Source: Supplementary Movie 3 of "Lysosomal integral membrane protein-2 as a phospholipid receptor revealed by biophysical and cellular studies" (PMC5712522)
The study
The authors combine structural, biophysical and cell experiments to ask whether LIMP-2, known as a receptor for the enzyme glucocerebrosidase, also has a role in handling lipids.

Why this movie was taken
It is part of the cell work on LIMP-2 at the cell surface. An MDCK cell (dog kidney epithelial line) was transfected with full-length LIMP-2 carrying an HA tag in its ectodomain. The live cell was incubated for 3 min with mouse anti-HA antibody, then 3 min with an anti-mouse antibody fragment carrying AlexaFluor 488, and filmed immediately after washing. Green therefore reports LIMP-2-HA that was accessible to antibody at the surface during labelling; unlabelled LIMP-2 is not seen. Single panel, spinning disc confocal, 37 °C. The printed clock, read as minutes:seconds, runs from 0 to 09:47.65 over 80 frames, about 7.4 s apart if evenly spaced. Scale bar 5 µm.

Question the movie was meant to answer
Where is the labelled LIMP-2-HA in the cell, and does its distribution change during the recording, and if so how?

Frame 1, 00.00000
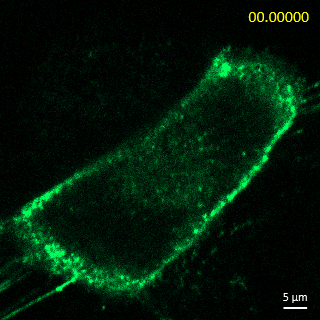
LIMP-2 normally spans the lysosomal membrane with two transmembrane segments, holding a large glycosylated ectodomain in the lumen and short tails in the cytosol. It carries glucocerebrosidase to lysosomes, and as a relative of the lipid-handling receptor CD36 it may also handle lipids. Some LIMP-2 reaches the plasma membrane, especially when overexpressed, exposing the ectodomain to the medium; a dileucine signal in its C-terminal tail is known to direct endosomal-lysosomal sorting. The antibodies tag only that exposed pool, so the movie can test whether surface LIMP-2 stays put, spreads within the membrane or is endocytosed.

At the start, labelled LIMP-2-HA lies mainly at the plasma membrane, tracing the cell's edge and the thin processes, probably retraction fibres or filopodia, that extend from both ends. It is uneven along that edge: fairly continuous on the long sides, grainy and patchy at the broad ends, where folded or sloping membrane, or clustering by the bivalent antibodies, could concentrate it. Much of the interior is dark, so little label has accumulated inside. The faint haze and small dots mid-cell could be upper or lower membrane grazing the optical section, or early endosomes filled during the six minutes of labelling; one frame cannot separate these.

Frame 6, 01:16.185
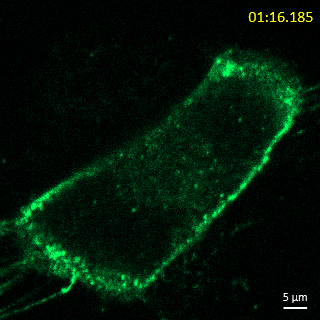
The cell already held some antibody-tagged LIMP-2-HA in small interior dots when filming began, and these are now on the move, while most label still lies at the plasma membrane. More dots stand out in the dark zone under one broad end: the first frame showed one sharp dot there, and two to four are seen at most time points since. The total number of interior dots has not risen, so this looks like carriers travelling through the section rather than the onset of uptake, which probably started during the six minutes of labelling. Lying well inside the outline and away from the haze, they fit early endocytic vesicles better than grazed surface membrane, although a single plane cannot prove it. Uptake could follow sorting signals in the LIMP-2 tail, bulk membrane turnover, or crosslinking by the bivalent antibody.

The patches at the broad ends largely hold their positions, so there is no wholesale redistribution along the surface. One labelled process, initially straight, bends progressively near its base, probably because its tension slackened or its root shifted; this shows that the cell edge is mechanically active, not that LIMP-2 was sorted.

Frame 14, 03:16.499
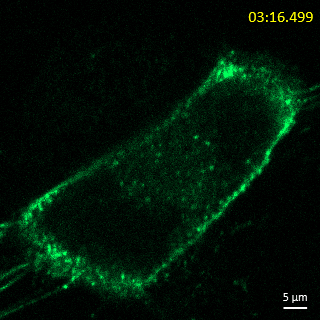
The cell now keeps a few of its labelled LIMP-2-HA carriers in place for a minute or more, while most label stays at the plasma membrane. The brightest interior dot, at the border of the haze, is distinct from 01:30 and stays within about 1 µm until 03:16; a second has held its place nearby since about 02:30, and a third joins the first at about 02:47. Their persistence marks them as real structures, probably early endosomes that are tethered or pausing, although small fixed clusters on a grazed surface are possible. The dark zones on either side behave differently: dots there come and go within one or two time points and build no store, so mobile and held carriers coexist. The total number of interior dots stays flat.

The long edges look slightly fainter and more beaded, with small spots just inside the membrane near one corner. These could be clusters, folds or newly formed vesicles; bleaching could account for the dimming. The end patches mostly persist. The bent process has partly straightened and its thick root has thinned, either because the slackening was reversible or because the root is leaving the section.

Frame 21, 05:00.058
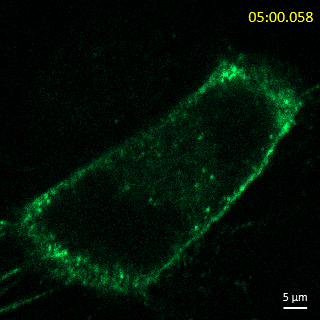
The cell still keeps most of its antibody-tagged LIMP-2-HA at the plasma membrane, while a small group of central carriers persists and slowly rearranges. Near the border of the haze, two dots about 2.5 µm apart have been followed since 03:16. At about 04:15 one steps some 1.6 µm away into the dark border, then returns, and by 05:00 the two have run together into a single elongated spot. Fusion of two endosomes would look like this, but so would overlap or one leaving the section. Deeper in the haze another pair stays together throughout, drifting little, as expected of endosomes held on the cytoskeleton. A few dots now also sit just inside one long edge, where newly formed endocytic vesicles would be expected, although membrane folds could look the same. The label does not gather into one perinuclear cluster, and the dark zones stay nearly empty.

The processes lose their visible connection to the cell: the thick root at one broad end fades gradually while its outer length remains labelled, and one process at the other end becomes hard to see. They may be thinning or withdrawing, but changes at both ends could equally mean that the roots have left the optical section. The end patches persist, with gradual local rearrangement.

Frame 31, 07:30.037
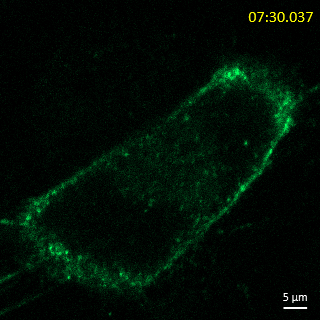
The cell still holds most of its antibody-tagged LIMP-2-HA at the plasma membrane, and uptake remains sparse rather than building to a visible store. The best example of a carrier is a dot just inside one long edge. It lies close to the membrane at 05:00, about 2.6 µm further along at 05:16 and slightly deeper by 05:30; it stays there at 05:46 and is gone by 06:00. If it is one carrier, it moved along the cortex at roughly 0.1-0.2 µm/s and then paused, as early endosomes elsewhere do when they engage the cytoskeleton intermittently, before moving on or leaving the section. A separate bright dot appears in the dark zone only at 07:30, so its origin is unknown.

The deep central pair is still recognisable until about 06:47 and then fades into the grain, but the number of interior dots over the whole region stays much the same. Its haze keeps roughly the same extent without brightening, so grazed surface membrane is a likelier main source than accumulating endosomes. Carriers may be recycling, dispersing or leaving focus. The broad ends stay labelled while their individual patches slowly rearrange, so there is no large-scale clearance on this timescale.

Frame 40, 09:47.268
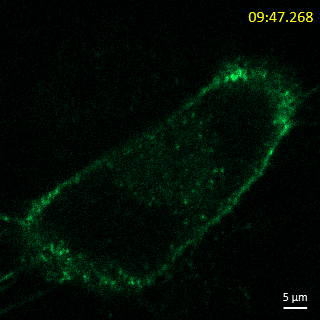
The cell ends this run with most of its antibody-tagged LIMP-2-HA still at the plasma membrane, while a small internal pool keeps turning over. By 07:46 the bright dot in the dark zone is gone from this section. A different bright dot flashes at the haze border at 08:00 and is gone by 08:16; nothing connects the two, so no speed can be read from them.

From 08:46 one carrier can be followed along the same border. It steps about 1 µm by 09:00 and about 2.5 µm by 09:16, holds until 09:30 and is gone by 09:47. A second dot deeper in the haze stays within about 1.3 µm from 08:30 to the end. These are probably early endosomes, one mobile with pauses and one tethered, though a grazed membrane cluster remains possible for the still one.

The cell edge has fallen to a little under half its starting brightness, and labelled strands lying off the cell have faded at least as much, so bleaching probably explains most of this loss. The central haze fades less, leaving the interior with a slightly larger share of the label, about 21% against 19-20% at the start. The broad ends stay labelled although their individual patches have been replaced. Over ten minutes this supports limited, dynamic internalisation without wholesale clearance. It cannot show whether carriers reach lysosomes.

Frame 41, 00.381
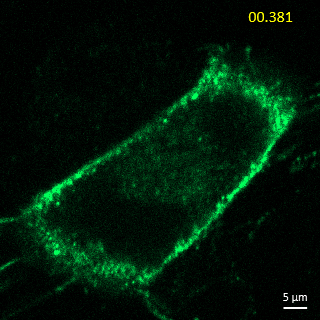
The cell has not recovered its surface LIMP-2-HA: the clock has returned to 00.381, so this view belongs to the start of the recording, 0.38 s after the first frame. The cell's outline, its haze and its two dark zones match that first frame, but the membrane detail differs. Here antibody-tagged LIMP-2-HA forms a stronger, more continuous line along one long side, short protrusions fringe one corner, and another process leaves the cell at the opposite end. A cell could not remodel this much in a third of a second, so this is probably a second optical plane through the same cell.

The LIMP-2-HA label therefore lines the plasma membrane at both levels, as expected of protein spread over the whole accessible surface. The central haze holds few distinct dots here and the dark zones almost none, so little label has accumulated inside at this level either. The thick process root that was so bright in the first frame is only faint at this height, which shows that a process can fade from view simply by lying above or below the section. Changes in brightness and shape have to be judged within one plane, so no loss of surface LIMP-2 can be read by comparing this view with the one just before it.

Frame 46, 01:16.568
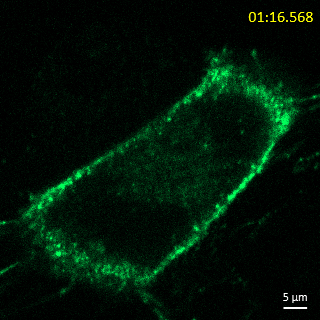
The cell again keeps most of its antibody-tagged LIMP-2-HA at the plasma membrane while a few labelled carriers appear inside. The dark zone beneath one broad end is empty until about 00:30. A dot is present there at 00:46.931, a similar one lies about 2 µm away at 01:00.424, and two are visible by 01:16.568. At 01:00 and 01:16 the first plane showed a dot at the same places at almost the same instants, so these are real objects inside the cell rather than grain, and they span or pass between the two levels. Another dot at the border of the haze lasts the whole interval and shifts about 2 µm, far more than the cell itself drifts. Such a mix of fast-appearing and slow dots fits early endosomes better than a slab of grazed membrane, though their entry from the surface is not seen.

The label falls by about a tenth at the cell edge and slightly more across the whole cell, as expected if bleaching is the main cause, with room for only a little uptake.

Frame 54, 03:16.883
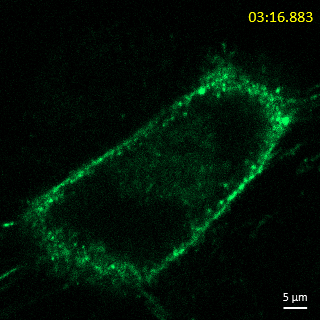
The cell now offers its clearest sign of peripheral uptake in this plane, as antibody-tagged LIMP-2-HA appears in discrete dots just inside both long edges. Beside one edge, a dot visible from about 02:00 stays within roughly 1 µm until 03:16.883, about 2 µm inside the membrane; a second, hard against the inner face of the same edge, has kept its place since about 01:30. Beside the opposite edge, a bright dot at a similar depth is present at both 03:00.422 and 03:16.883. A deeper dot, about 8 µm inside and bright from 02:30.410 to 03:00.422, is dimmer at 03:16.883 but still in place. Early endosomes held near the cortex would look like the peripheral dots, but inward folds of the membrane could too, and no budding is seen.

Most label still lies at the surface, where it becomes more uneven. One compact spot near a corner of the broad end brightens, and label at the other corner draws into a smaller, sharper spot that keeps its intensity while the surrounding membrane dims; it is too bright from the start to tell whether it gains label. Antibody crosslinking or local folding could explain both. Part of one long edge also broadens, probably as the membrane tilts, so its fading is not simply loss of LIMP-2. The central haze does not brighten, so uptake remains limited.

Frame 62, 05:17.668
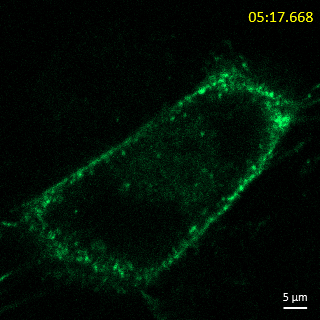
The cell now holds some of its antibody-tagged LIMP-2-HA in long-lived internal dots, while most stays at the plasma membrane. Just inside one long edge, the dot present at 03:16.883 keeps its place throughout, and a brighter neighbour stands clear of the membrane from about 03:47 and barely moves to the end. Beside the opposite edge, a dot shifts about 2 µm and is gone by 04:16.878. Early endosomes, some tethered in the cortex and others mobile, could explain this. A deeper dot, about 8 µm from the nearer long edge, is present at 05:00.442 and still there at 05:17.668; at that depth an inward fold of the side membrane is unlikely, though its entry is not seen. The number of central dots does not rise, and the haze does not brighten, so entry and loss from this section roughly balance.

The bright corner spot stretches toward the processes, then resolves into several spots, so folded membrane at their base now seems likelier than one stable antibody aggregate. The adjoining end margin narrows, probably by membrane reshaping, while bleaching or uptake could contribute to edge dimming.

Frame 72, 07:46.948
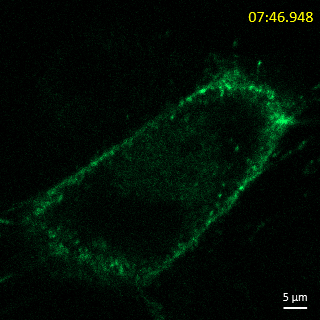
The cell's internal LIMP-2-HA dots turn over rather than build up, while most antibody-tagged protein stays at the plasma membrane. The deep dot followed from 05:00.442 shifts only about 1 µm, lasts until 06:30.409 and is gone by 07:00.414, yet the number of interior dots stays flat. In the dark zone near the bright corner, another dot appears at 06:30.409, is brightest at 06:48 and 07:16.959, and is still present at 07:46.948. It has moved about 3 µm away from the corner, mostly parallel to the nearby long edge, slowly enough to suggest an early endosome with pauses or weak tethering. At 07:30, when it dims here, the first plane showed a bright dot at the same spot, where it had been faint at 07:16. Its flicker is therefore best explained by one carrier moving up and down between the two levels, without needing fusion. Fresh dots also line that edge at the end, but no budding is seen.

The corner's label draws out into a tapered spike along a process, supporting folded membrane at its root. The adjoining edge broadens and blurs as its peak falls, so membrane tilt joins bleaching in explaining its dimming, and any uptake contribution cannot be separated.

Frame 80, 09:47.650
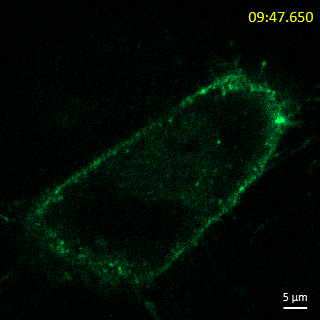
The cell finishes this series with most antibody-tagged LIMP-2-HA still at the plasma membrane and a sparse, changing set of internal dots. The dark-zone dot stays within about 1.5 µm until 08:30. At 08:46 a dot lies about 3 µm deeper, at the haze border, with another nearer the edge. The deeper one matches a bright dot in the first plane at the same moment, which stepped on by 09:00; by 09:16 both planes show a dot about 2.5 µm further on. It is faint here at 09:30 and sharp again at 09:47, within about 1 µm. If this is one carrier, it travelled roughly 6 µm from near the corner to the border of the haze in three minutes, in short runs with pauses, as an early endosome on the cytoskeleton would. In contrast, the dot just inside the opposite long edge barely moves for the full two minutes, brightest near 09:00; a tethered endosome or a membrane fold could explain it. The haze does not brighten, arguing against a growing store.

The corner spike shortens from about 09:00 into a compact spot, probably as membrane gathers at the root of a process, though antibody clustering remains possible. The adjoining edge narrows in part, so some of its broadening was reversible and probably reflected membrane tilt. Across both series, limited endocytosis is likely, but no arrival in lysosomes is shown.

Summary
LIMP-2 normally works in lysosomal membranes, binding glucocerebrosidase through its luminal ectodomain. In HeLa cells tagged full-length LIMP-2 sits almost entirely in late endocytic compartments (PMC6684646), so the antibodies here may mark only a minor surface share. The cell keeps most of that share on its edge and thin processes. The clock runs twice, offset by 0.38 s, probably as two optical planes sampled about every 15 s, so changes must be read within each series.

Interior dots are present from the first frame and their number does not rise in either series. Some are fleeting, others hold their places for minutes, as with central dots from 01:30 to 05:00 in the first plane and a dot just inside one long edge from about 01:30 to 09:47 in the second. One carrier, seen alternately in both planes, probably moved about 6 µm from near a corner to the central haze between 06:30 and 09:47. These are probably early endosomes, some tethered and others moving, with turnover matching entry.

Within each series the edge falls to a little under half its starting brightness. Labelled strands off the cell also fade to roughly a third to a half, so bleaching probably explains most of the loss. The central haze keeps nearly 60%, so the interior's share of the label rises slightly.

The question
Partly answered. Antibody-accessible LIMP-2-HA lies mainly at the plasma membrane throughout: compare 00.00000 with 09:47.268, and 00.381 with 09:47.650. Its distribution changes modestly. Discrete internal dots move, persist and turn over (05:00.058, 07:30.037, 09:47.650), best explained by limited endocytosis already under way when filming began, and the interior share of label rises only from about 18-20% to 20-21%. Surface label becomes more uneven, with one bright corner spot, and the patches at the broad ends are gradually replaced. Wholesale clearance, a growing internal store and arrival in lysosomes are not seen. No budding is captured, and membrane folds could mimic dots near the edge. Bivalent antibody may itself cause clustering or uptake, and bleaching prevents measuring loss from the surface.

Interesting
First, a dot stays within about 1 µm just inside one long edge for some eight minutes in the second series. It could be an early endosome held by cortical actin, or a persistent membrane fold; the long stillness makes the two hard to separate, and confidence is low. Co-imaging Rab5, stripping surface antibody with acid and mildly perturbing actin would separate these.

Second, label concentrates at the corner where a process joins the cell (03:16.883), stretches into a spike, then compacts again (09:47.650), fading less than the cell as a whole. Membrane may be gathering at the process root, or antibody may be clustering LIMP-2; confidence is low, partly because this corner is at the display limit from the start. A uniform membrane dye, z-stacks and directly labelled monovalent anti-HA fragments would tell.

Third, faint beaded strands lie beyond one long edge and stay nearly still within the second series (00.381, 09:47.650). They might be retraction fibres or membrane left on the substrate, carrying LIMP-2 away from the cell, although a neighbouring cell or antibody sticking to the substrate is possible; confidence is low. Untransfected controls, a membrane marker and earlier filming of the moving edge would test this.

